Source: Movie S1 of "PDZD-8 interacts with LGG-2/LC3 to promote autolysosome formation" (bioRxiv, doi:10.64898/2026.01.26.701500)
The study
The authors ask whether PDZD-8, an endoplasmic reticulum protein with a lipid-transfer domain, has a role in autophagy. They work mainly in the epidermis of early L4 larvae, where autophagy is induced by acute heat stress (1 h at 37°C, then recovery at 20°C).

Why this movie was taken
To follow autophagosomes and lysosomes over time in a living pdzd-8(syb3082) null mutant, 3 h after heat stress. Green is GFP::LGG-2 (LC3 homologue, autophagosome marker); red is NUC-1::mCherry (lysosome lumen); yellow/orange is overlap of the two. Single panel, one epidermal field, spinning-disk confocal, worm held in a microfluidic chip. The legend says one image every 15 min over 2 h 45 min, but the file has 19 frames and the methods also mention 5 min intervals for a time-lapse video, so the frame interval is unsure. No clock is printed. Scale bar 1 µm.

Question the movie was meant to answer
How do the green and red structures behave relative to each other over time in this mutant after heat stress, in position, size and brightness?

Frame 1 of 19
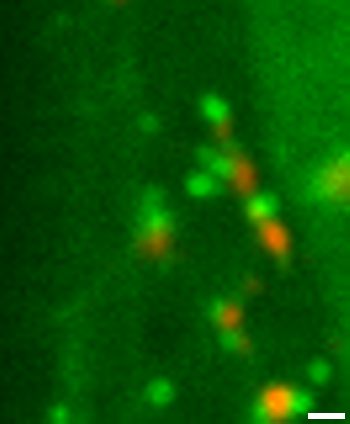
The epidermis is clearing heat-damaged material by autophagy. Normally a membrane grows around the cargo, LGG-2 is lipidated onto it, and the closed autophagosome docks and fuses with a lysosome, whose acid hydrolases digest the contents. GFP::LGG-2 should dim after fusion, since acid quenches GFP and proteases degrade it, while NUC-1::mCherry persists in the lysosome lumen. PDZD-8 sits in the ER and, in C. elegans embryos, also at ER contacts with RAB-7-positive late endosomes, where it can transfer lipids (PMC8523718). This null mutant therefore tests whether autophagosomes still meet, fuse with and mature in lysosomes without it.

Three hours after heat stress, autophagosomes are plentiful: LGG-2 puncta roughly 0.5–0.7 µm across stand out from a diffuse, probably cytosolic LGG-2 pool. A few sit alone, but most abut a lysosome, and one chain alternates autophagosomes with NUC-1 compartments. Their signals remain largely side by side, so many pairs look apposed, perhaps docked, rather than fused. Overlap is limited to some junctions, a hazy body at the field's edge and the largest lysosome, about 0.8 µm wide and flanked by LGG-2. At this resolution, overlap could mean fusion or just tight contact. Only time can tell whether these pairs are stalled or about to merge.

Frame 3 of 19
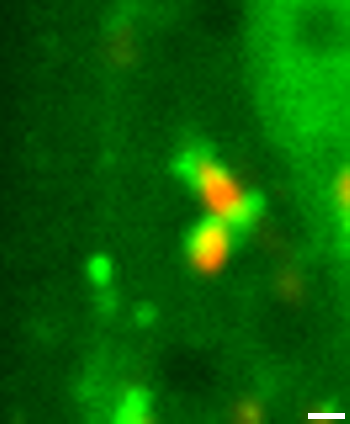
The mutant's lysosomes are consolidating and drawing LGG-2 bodies into tight clusters, so the loss of PDZD-8 has not frozen these organelles or kept them apart. The loose chain first gave way to an angular NUC-1 compartment just over 1 µm across, with a broad LGG-2 overlap on one side and faint NUC-1 threads several micrometres long leaving it in two directions. These are probably lysosomal tubules, since epidermal lysosomes can be tubular in other L4 worms (PMC10085801). By the next image only a shorter, thicker NUC-1 trail with a small body along it remained, while the cross-section of bright NUC-1 in the cluster had nearly doubled to 1.7 µm². Beads and tubules may be feeding into larger lysosomes, although a focus shift could add to the increase. Now two elongated lysosomes lie end to end with LGG-2 bodies at their ends and between them.

Overlap has grown, most clearly in the lower lysosome, where LGG-2 caps one end and grades into NUC-1. Either the contents have begun to mix or an autophagosome is pressed against, or above, the lysosome. LGG-2 remains bright there, so quenching and degradation are not yet evident. Fewer lone autophagosomes are visible than in the previous image, but the widely spaced images prevent me from counting this as clearance, or tracing which bodies merged.

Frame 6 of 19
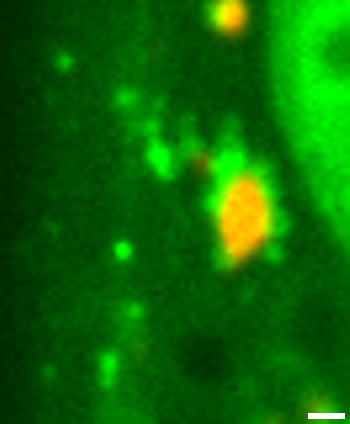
The mutant's paired lysosomes have very probably merged, so lysosome fusion is not blocked outright without PDZD-8. The two NUC-1 compartments first lined up, joined by an LGG-2 bridge, with cross-sections of about 1.2 and 0.8 µm². By the next image a single smooth oval, about 1.4 by 1.8 µm, lay in their place with the same total of 2.0 µm². Two bodies stacked in depth should have shown less area than their sum, which favours a real merger. LGG-2 signal filled almost all of the NUC-1 outline, as expected if autophagosome contents had entered a shared lumen.

The compartment is now longer, about 2.2 µm, and larger, about 2.4 µm², so it may have taken in more membrane and contents. Its LGG-2 signal above the cytosol has meanwhile fallen by over a third. The surrounding LGG-2 has not dimmed, so bleaching is unlikely; GFP quenching or degradation could be starting, though a focus shift could also contribute. Considerable LGG-2 signal remains inside, and new LGG-2 bodies crowd the rim, perhaps docked and awaiting fusion. Lone autophagosomes are numerous again, so their earlier scarcity was not clearance.

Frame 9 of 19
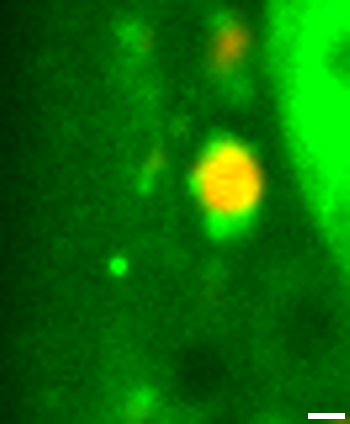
The fused compartment has relaxed into a rounder body without clearing its LGG-2. It went from about 1.4 by 2.2 µm to roughly 1.6 by 1.8 µm with its cross-section steady near 2.3 µm², so it has probably reshaped rather than grown, as a merged vesicle does when membrane tension evens out.

LGG-2 signal over the NUC-1 lumen rose again by about 40%, became lopsided next to a cluster of LGG-2 bodies, then evened out as that rim shrank to a cap at one end. Docked autophagosomes may have emptied into the lumen and their contents mixed, or they may simply have moved above or below it. The LGG-2 drop I read earlier as possible quenching was thus partly reversed. Either delivery outpaces degradation, or the lumen acidifies or digests poorly without PDZD-8; this movie alone cannot separate these. In wild-type epidermis, lysosomal quenching of a GFP-tagged hydrolase is itself gradual, over many hours (PMC10240538), so lingering LGG-2 is not by itself a defect.

One compact autophagosome stays nearly in place, still bright and without NUC-1, so not every autophagosome is reaching a lysosome. Most other lone LGG-2 bodies have faded or left the focal plane.

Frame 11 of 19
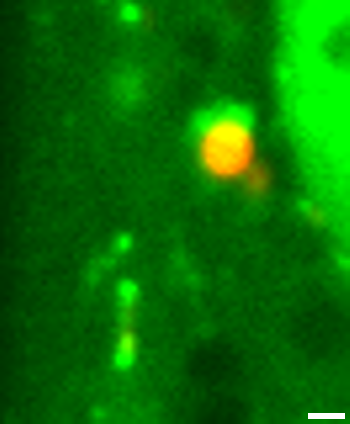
The large lysosome has lost about a quarter of its cross-section, yet it keeps its LGG-2 and LGG-2 bodies still crowd it. Its NUC-1 area fell from 2.3 to 1.7 µm² in one image, as it went from about 1.6 by 1.8 µm to 1.3 by 1.7 µm, then rounded to about 1.4 by 1.5 µm with no further loss. Its edge stayed equally sharp during the drop, which argues against simple defocus, although the image may cut it away from its widest plane. A small NUC-1 body appeared beside it during the drop and remains, fainter, at its edge. The lysosome may have shed membrane and lumen by fission, but the small body could equally have arrived from elsewhere.

LGG-2 overlap is strongest next to the attached bodies, which went from one end to a flank and then to the opposite end. This weakens my reading of evenly mixed contents: some overlap is probably autophagosomes pressed over the lysosome. LGG-2 on the far side stays well above the cytosol too, and the lumen's average has hardly changed, so shrinkage has so far come without clearance.

Elsewhere, LGG-2 bodies now bracket a faint NUC-1 compartment in a 2.4 µm chain. The lone autophagosome may have joined it, but a second punctum nearby makes its identity uncertain.

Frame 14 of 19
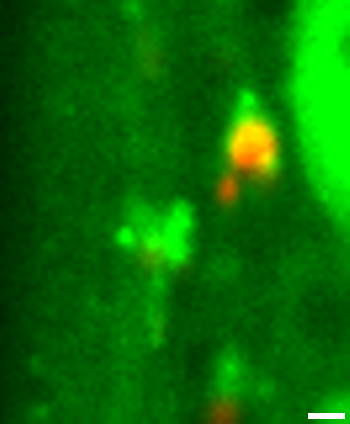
The mutant's large lysosome keeps meeting autophagosomes and still carries LGG-2, but it has shrunk again and its LGG-2 content is now unsteady. The LGG-2 cap first narrowed with little change over the lumen. In the next image only a faint flank body remained and LGG-2 over the lumen halved, while the compartment contracted from about 1.8 to 1.4 µm² and stayed NUC-1-filled and sharp-edged. LGG-2 was therefore lost selectively, perhaps by quenching and digestion, or because overlying autophagosomes detached or left the focal plane. Some LGG-2 persisted within the NUC-1 outline even then, which favours residual cargo in the lumen. A tapered LGG-2 body now sits on the lysosome and overlap has partly recovered, without any regrowth of the lysosome, so at least some of it probably comes from the attached body.

The small NUC-1 body vanished and one now lies on the opposite side, so lasting fission looks less likely than transient contact or passage through focus.

Away from this lysosome, the LGG-2 chain has given way to shifting groups and now an irregular cluster about 2 µm wide. It touches only faint NUC-1 and trails a dim, mainly LGG-2 thread. These autophagosomes may be gathering faster than they are digested, although bodies moving in from other depths could build the same cluster.

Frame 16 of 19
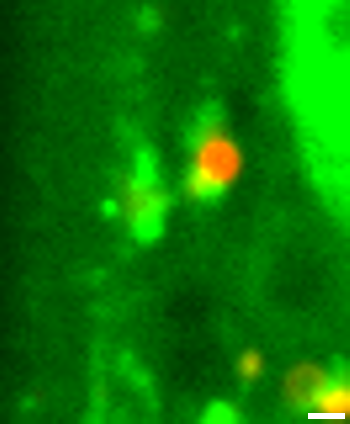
The large lysosome has now lost most of its LGG-2 overlap, so this mutant can produce a NUC-1 compartment with little LGG-2 inside. The signal over the lumen more than halved within one image and held in the next, while the compartment shrank slightly to 1.2 µm², stayed NUC-1-filled, and cytosolic LGG-2 did not dim. About a third of the previous excess over the cytosol remains. The cause could be quenching and digestion, or an overlying autophagosome sliding off, since LGG-2 bodies reappeared around the rim. A new LGG-2 body now presses on it, overlapping only at the contact, which looks like docking without mixed contents.

The neighbouring cluster compacted and then stretched to about 2.5 µm, with faint NUC-1 between bright LGG-2 lobes. Its small satellite autophagosome has stayed bright and separate. Near the field's edge, compartments carrying both markers have appeared, though tissue drift probably brought them into view. One is a ring about 1.2 µm across, with NUC-1 displaced to a rim around a dimmer core and an LGG-2-rich body against it. That is how an autolysosome packed with undigested material should look, and electron microscopy of this mutant's epidermis shows autolysosomes filled with membrane whorls around a core.

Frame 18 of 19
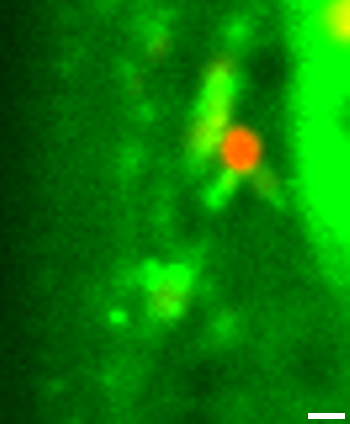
The large lysosome has lost its remaining LGG-2 while autophagosomes keep contacting it, which strengthens the case that this mutant can clear a lysosome lumen. LGG-2 over the lumen fell to the level of the surrounding cytosol and held there for two images. A NUC-1-filled body without excess LGG-2 also shows that the earlier overlap was not mCherry leaking into the GFP signal. The lysosome went on shrinking, to about 1.0 µm² (roughly 1.05 by 1.2 µm), still sharply outlined. The earlier contact overlap disappeared without LGG-2 spreading inside. Those bodies probably separated or shifted aside, although fusion with rapid quenching could look similar.

Two LGG-2 bodies first flanked it, near a chain mixing LGG-2 with small NUC-1 compartments. By the next image, a 2.7 µm LGG-2 body with weak NUC-1 lay alongside, with a short LGG-2 rod and a fainter mixed body also touching the lysosome. The chain may have coalesced into the long body, or unresolved vesicles may simply have lined up.

The ring-shaped NUC-1 compartment near the field's edge kept its dim core for another image, with LGG-2 now arching over it, before it left view. The neighbouring cluster compacted, then a lobed cluster with faint NUC-1 appeared about 2.5 µm farther away. If it is the same one, it moved independently of the lysosome. The nearby satellite cannot be traced continuously, so its persistence is uncertain.

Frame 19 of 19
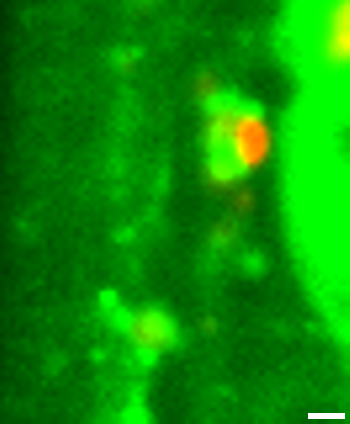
The mutant's large lysosome ends the movie still in contact with abundant LGG-2. The long LGG-2 body beside it has given way to a thicker, curved assembly about 2.5 µm long that wraps one flank and one end. The lysosome has narrowed to roughly 0.8 by 1.3 µm, perhaps pressed by its neighbours or partly overlain by them. Overlap is strongest along the shared edge and its lumen stays NUC-1-rich, which fits tight docking better than mixed contents. Weak NUC-1 within the assembly suggests that some of it is already autolysosomal.

The lobed cluster has been replaced by a rounder body, about 1 µm wide, carrying both markers and joined to a string of LGG-2 bodies. Its contents may have mixed by fusion, with LGG-2 not yet degraded, but unresolved stacking could look the same.

Without PDZD-8, contact clearly persists and some fusion is likely, yet LGG-2-rich compartments remain to the end. Whether clearance is slowed requires comparison with wild type.

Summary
After heat stress, the epidermis encloses damaged material in LGG-2-coated autophagosomes, which fuse with NUC-1-containing lysosomes for digestion. I give times as frames: 19 frames span 90 min at 5 min or 4.5 h at 15 min, and neither matches the stated 2 h 45 min, which would need about 9 min per frame.

At frame 1, autophagosomes and lysosomes lay mostly side by side, some in a chain. At frame 2 faint NUC-1 threads, probably tubules, ran from a growing lysosome, and by frame 3 two elongated lysosomes lay end to end among LGG-2 bodies. They very probably merged between frames 4 and 5, since the single oval kept their summed cross-section of 2.0 µm², with LGG-2 across most of its lumen. This compartment, if it was the same one throughout, reached about 2.4 µm² at frames 6–7, rounded, and then shrank in steps to 1.7 µm² (frame 11), 1.4 µm² (frame 14) and 1.0 µm² (frame 18). Its LGG-2 stayed high until frame 12, fell with one partial rebound, and was at cytosolic level by frames 17–18. Autophagosomes kept contacting it, and by frame 19 a curved LGG-2 assembly wrapped it. Meanwhile, neighbouring autophagosomes gathered into chains and clusters with faint NUC-1, and a rounder body carrying both markers ended the movie.

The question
LGG-2 and NUC-1 structures in the mutant first cluster, then at least one group fuses into an enlarged compartment positive for both, which later loses LGG-2 and size together. Contact does not require PDZD-8 (frames 1, 11, 16, 19), and the summed area plus shared signal (frames 4–6) make fusion very likely. LGG-2 was lost selectively: the lumen stayed NUC-1-filled and the cytosol did not dim. NUC-1 is too bright in the display to show whether its own level changed.

Other LGG-2 bodies regrouped and remained bright at frame 19, some with weak NUC-1. Side-by-side contact looks more common than complete mixing, which could reflect slow fusion or maturation. Docking, overlap in depth and fusion are not fully separable here. Loss of GFP from wild-type epidermal lysosomes is also gradual (PMC10240538), so without a wild-type movie a delay, or its cause, cannot be shown.

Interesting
1. The main lysosome lost over half of its cross-section between frames 9 and 18 while its LGG-2 disappeared. It may have digested its contents and retrieved membrane, as reforming lysosomes do through tubules that depend on PI(4,5)P2 in mammalian cells (PMC6697732), a lipid that PDZD-8 helps keep low on endosomes in C. elegans embryos (PMC8523718). No lasting tubule was seen during shrinkage; the threads at frame 2 preceded fusion. Confidence in the shrinkage is moderate, since the outline stayed mostly sharp but only one plane was followed; the mechanism is a guess. Fast volumetric imaging with a lysosomal membrane marker would test this.

2. Compartments differ at the same moment: at frame 16 the main lysosome is LGG-2-poor and evenly filled, while another near the field's edge is a ring about 1.2 µm wide, with NUC-1 around a dim core and LGG-2 against it through frame 17. The core may be undigested cargo, as in the whorl-filled autolysosomes seen by electron microscopy in this mutant. The difference is clear, the cause is not. A ratiometric lumenal pH sensor, tracked alongside LGG-2, would help.

3. A large, smooth-edged domain beside these organelles has strong diffuse LGG-2 signal and a dark round inclusion (frames 6, 11), and brightens during the movie. It could be a nucleus with its nucleolus, or a neighbouring cell. Drift into focus could explain the brightening, so confidence is low. Nuclear and cell-boundary markers with z-stacks would identify it.

